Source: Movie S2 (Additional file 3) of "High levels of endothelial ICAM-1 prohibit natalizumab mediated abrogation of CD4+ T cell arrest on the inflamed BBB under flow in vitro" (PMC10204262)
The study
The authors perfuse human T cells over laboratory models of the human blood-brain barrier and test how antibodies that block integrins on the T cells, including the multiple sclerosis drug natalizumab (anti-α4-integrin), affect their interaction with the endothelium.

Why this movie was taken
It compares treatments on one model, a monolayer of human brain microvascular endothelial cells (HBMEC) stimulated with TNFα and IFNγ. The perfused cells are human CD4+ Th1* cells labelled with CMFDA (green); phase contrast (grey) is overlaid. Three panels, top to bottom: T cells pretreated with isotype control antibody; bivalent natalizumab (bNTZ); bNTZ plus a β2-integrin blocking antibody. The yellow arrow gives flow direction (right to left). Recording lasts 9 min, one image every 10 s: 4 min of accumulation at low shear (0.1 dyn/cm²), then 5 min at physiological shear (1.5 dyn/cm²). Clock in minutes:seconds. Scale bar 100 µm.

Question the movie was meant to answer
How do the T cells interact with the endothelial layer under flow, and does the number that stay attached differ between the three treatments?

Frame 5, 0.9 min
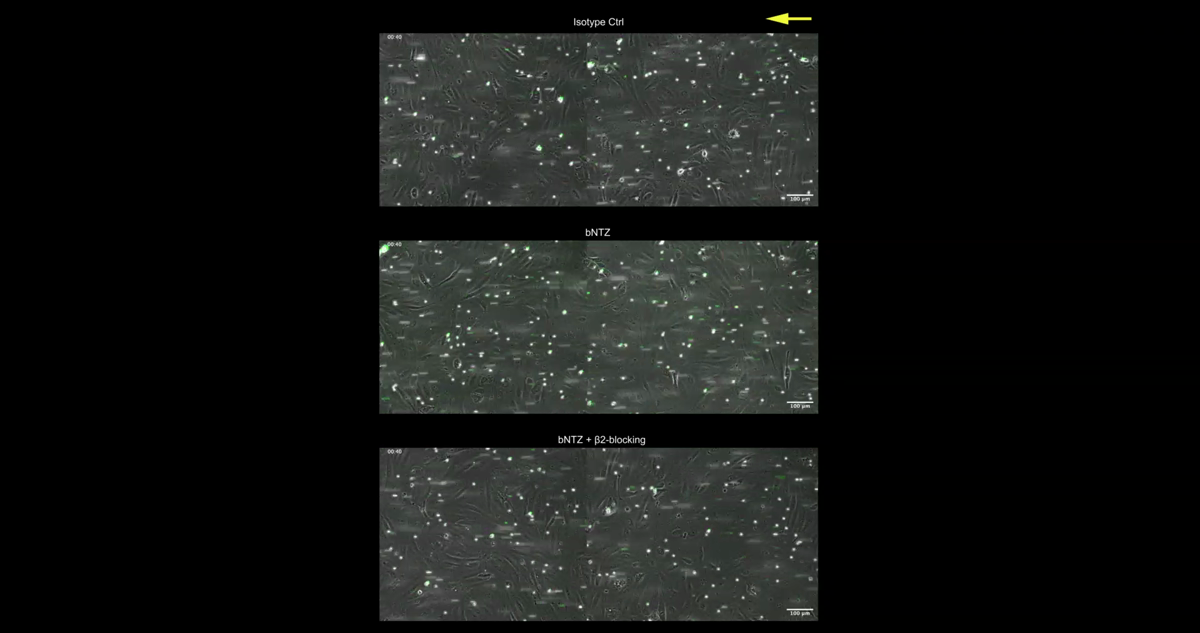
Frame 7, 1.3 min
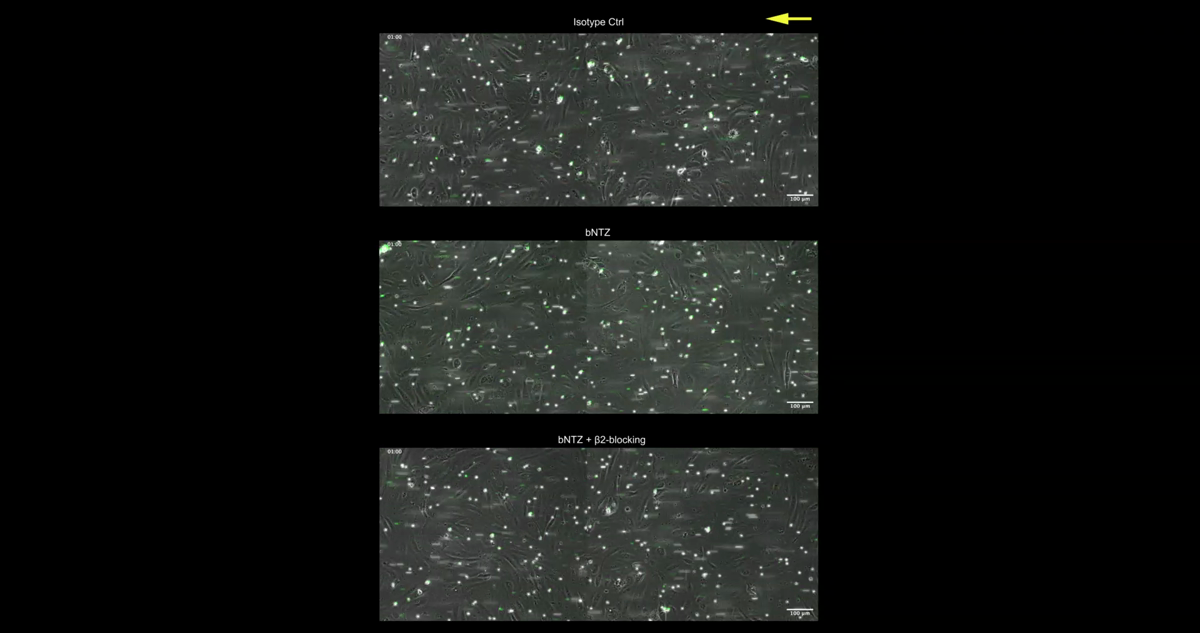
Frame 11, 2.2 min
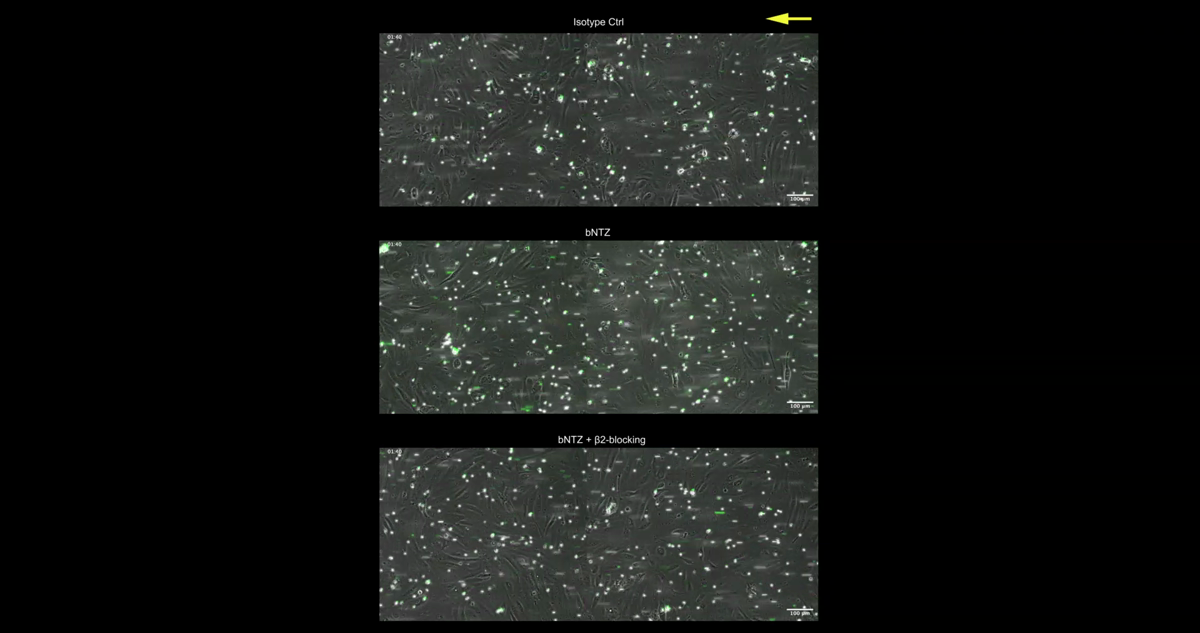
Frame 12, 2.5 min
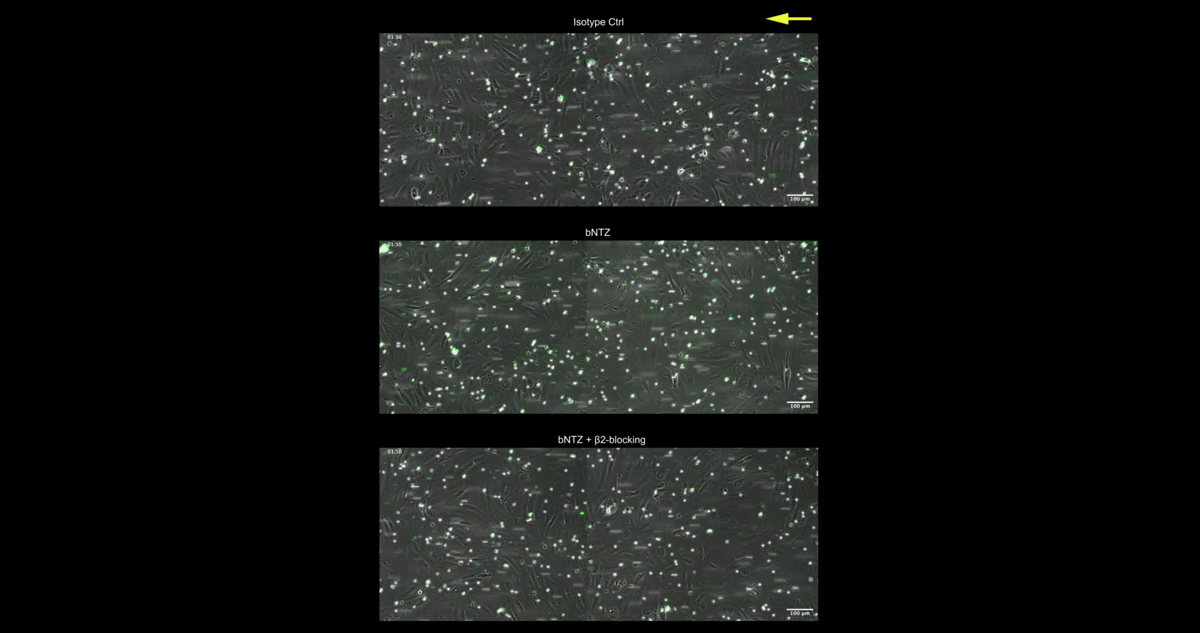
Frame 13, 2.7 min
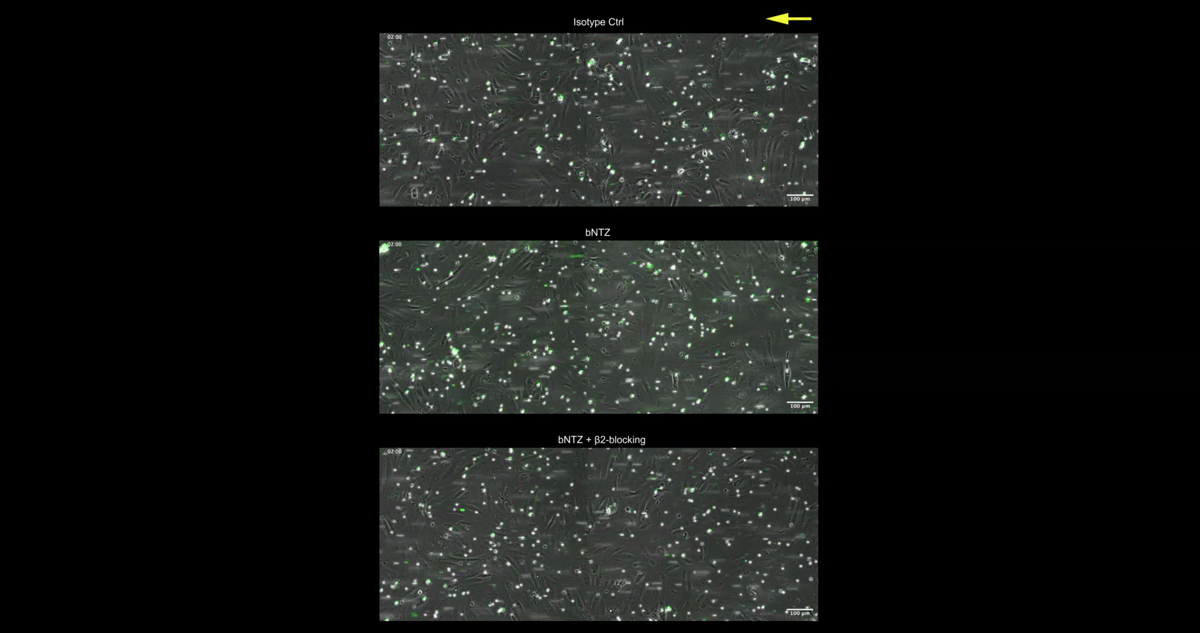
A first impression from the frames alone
The effect of double blockade is set mainly at low drag, before the shear test. Seen, with counts from the notes: cells near the surface with both integrins blocked outnumber the control at 3:50, yet about half as many have held a site for 20 s. At 4:00 the crowd falls by about half with natalizumab and only slightly more with double blockade. Held cells mostly survive (about four in five against two in three), while others seldom do. Inference: β2 availability mainly governs conversion of contact into arrest, with a smaller effect on the strength of arrests already made. An endpoint count after shear hides this distinction.

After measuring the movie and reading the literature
Blocked T cells mostly fail before the flush
When both adhesion receptor families on T cells are blocked, most of the shortfall in attached cells compared with untreated-like controls is already there during gentle-flow loading (128 cells holding still against 204), and a smaller part is lost when the flow is raised.

Limits first: images are 10 s apart, there is one field per treatment, and this movie has no β2-alone panel. Whether blocked cells never stop, or stop and let go within seconds, cannot be tested here.

A T cell at gentle flow may be near the endothelium because it is bound or because it is drifting along it. Raising the flow removes the drifters. Does blockade stop cells becoming bound, or weaken those already bound?

In Movie S2, just before the rise, 204 control, 170 natalizumab (bNTZ) and 128 double-blocked cells had held a place for 20 s, although the double-blocked field was more crowded than control (365 v 308). After the rise 189/204, 146/165 and 97/125 held cells remained (stricter matching), but only 15-25% of the others. Against control, 69-84% of the held-cell deficit existed before the rise. Against bNTZ, the comparison that isolates adding β2 blockade, the share is 66-80% but bootstraps agree in only 83-92%: suggestive, not firm. Held double-blocked cells were also weaker, so strength matters too.

One part of the observation misleads. Control traffic fades 30-40 s before the rise; at 3:20 the crowds are equal (346 and 335). With supply still on, held cells rose by 138, 126 and 80, so the deficit remains.

Other movies agree. In S1, only 5 of 1078 new appearances under double blockade held about 30 s, near chance, against 103 of 1446 in control. In S3, β2 blockade alone left 314 cells near the surface but 17 held, against 167 of 322; 15 of 17 survived. In S4, three blocked ligand panels had 17, 11 and 10 held, close to chance, against 291, 539 and 465.

The β2 reading needs narrowing. α4 blockade on VCAM-1 behaves the same, and the paper's triplicates show β2 blockade alone does not reduce arrest on this endothelium (Fig. 3C). The data fit whichever integrin the surface depends on. bNTZ alone has a lower rate per appearance (5.2 v 8.3%) but nearly the same gain in held cells, so its effect is unclear.

The paper plots endpoints only (Figs 1, 3-6). The same laboratory had already described unbound cells washing away while most arrested cells stay (PMC3560242). What is left is the counted split under blockade: a modest new case of a known kind. Imaging at 1 s or faster, with β2-alone and replicate fields, would settle the rest.

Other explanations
1. Deficit arises mainly by detachment at the shear rise (the stated refutation). For: survival 97/125 v 189/204, and v bNTZ 8-17% of bootstraps favour it. Against: 128 v 204 already held before; S3 17 v 167. As main cause v isotype about 5%, v bNTZ about 20%; as a contributor of 16-34%, likely.
2. Supply differences. For: isotype traffic thins before the rise; in S1 double blockade near-surface traffic ends early. Against: with supply on, held cells rise 138 v 80; per-appearance rate 8.3 v 3.2%; S1 5/1078 v 103/1446. As main cause about 7%; it does explain 'outnumbers control'.
3. Arrests shorter than one frame, normal stopping but quick release. Cells already held 20 s are lost at similar rates at low shear (4-9% per 30 s), but shorter arrests are untested. About 35% as the underlying form of the same timing.
4. Counting artefact. Same order in four threshold settings and two radii, shift controls near 1-2%, no drift. About 3%. Limits: repeated counting of slow rollers in the per-appearance rate; S3 survival depends on threshold (isotype 0.81 or 0.69).
5. Field or preparation variation: one field per treatment, so sizes are uncertain; paper's triplicate endpoint agrees in direction (Fig. 3C).

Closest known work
Nearest, opened: PMC3560242, same laboratory's method paper. Same: arrested T cells increase through low-shear accumulation, unbound cells are washed away at the rise, few arrested cells detach. Differs: mouse endothelium; the passages read have no blocked comparison or split. What is left as new: counts of how much of the blockade deficit exists before the rise.
PMC4888311, opened: firm adhesion scored as cells staying through accumulation and after the rise to 1.5 dyn/cm². Differs: microRNA study, one combined endpoint.
PMC10204262, source, opened: same experiment, endpoint only.
PMC3410440 and PMC5372244: search abstract only, not opened; VLA-4/LFA-1 review, and shear-resistant adhesion endpoint.
The 2010 mouse ICAM-1/ICAM-2/VCAM-1 arrest paper (from memory) was not found in the open set, so it is unchecked and could already contain this.

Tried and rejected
Raw near-surface counts at 3:50 as a fair comparison: rejected, isotype traffic thins first. Drift or threshold artefact: rejected. Faster loss of already held cells at low shear: not seen. Exclusive β2 attribution: not supported (S4 α4 block on VCAM-1 gives the same). My own earlier claim that bNTZ alone lowers conversion in S2: weakened, since its per-appearance ratio is 0.64 but its gain in held cells is 126 v 138. S1 raw held counts: rejected because the double-blockade panel has objects present from the first frame; replaced by new holds only. First S4/S1 run returned nothing and was rerun.

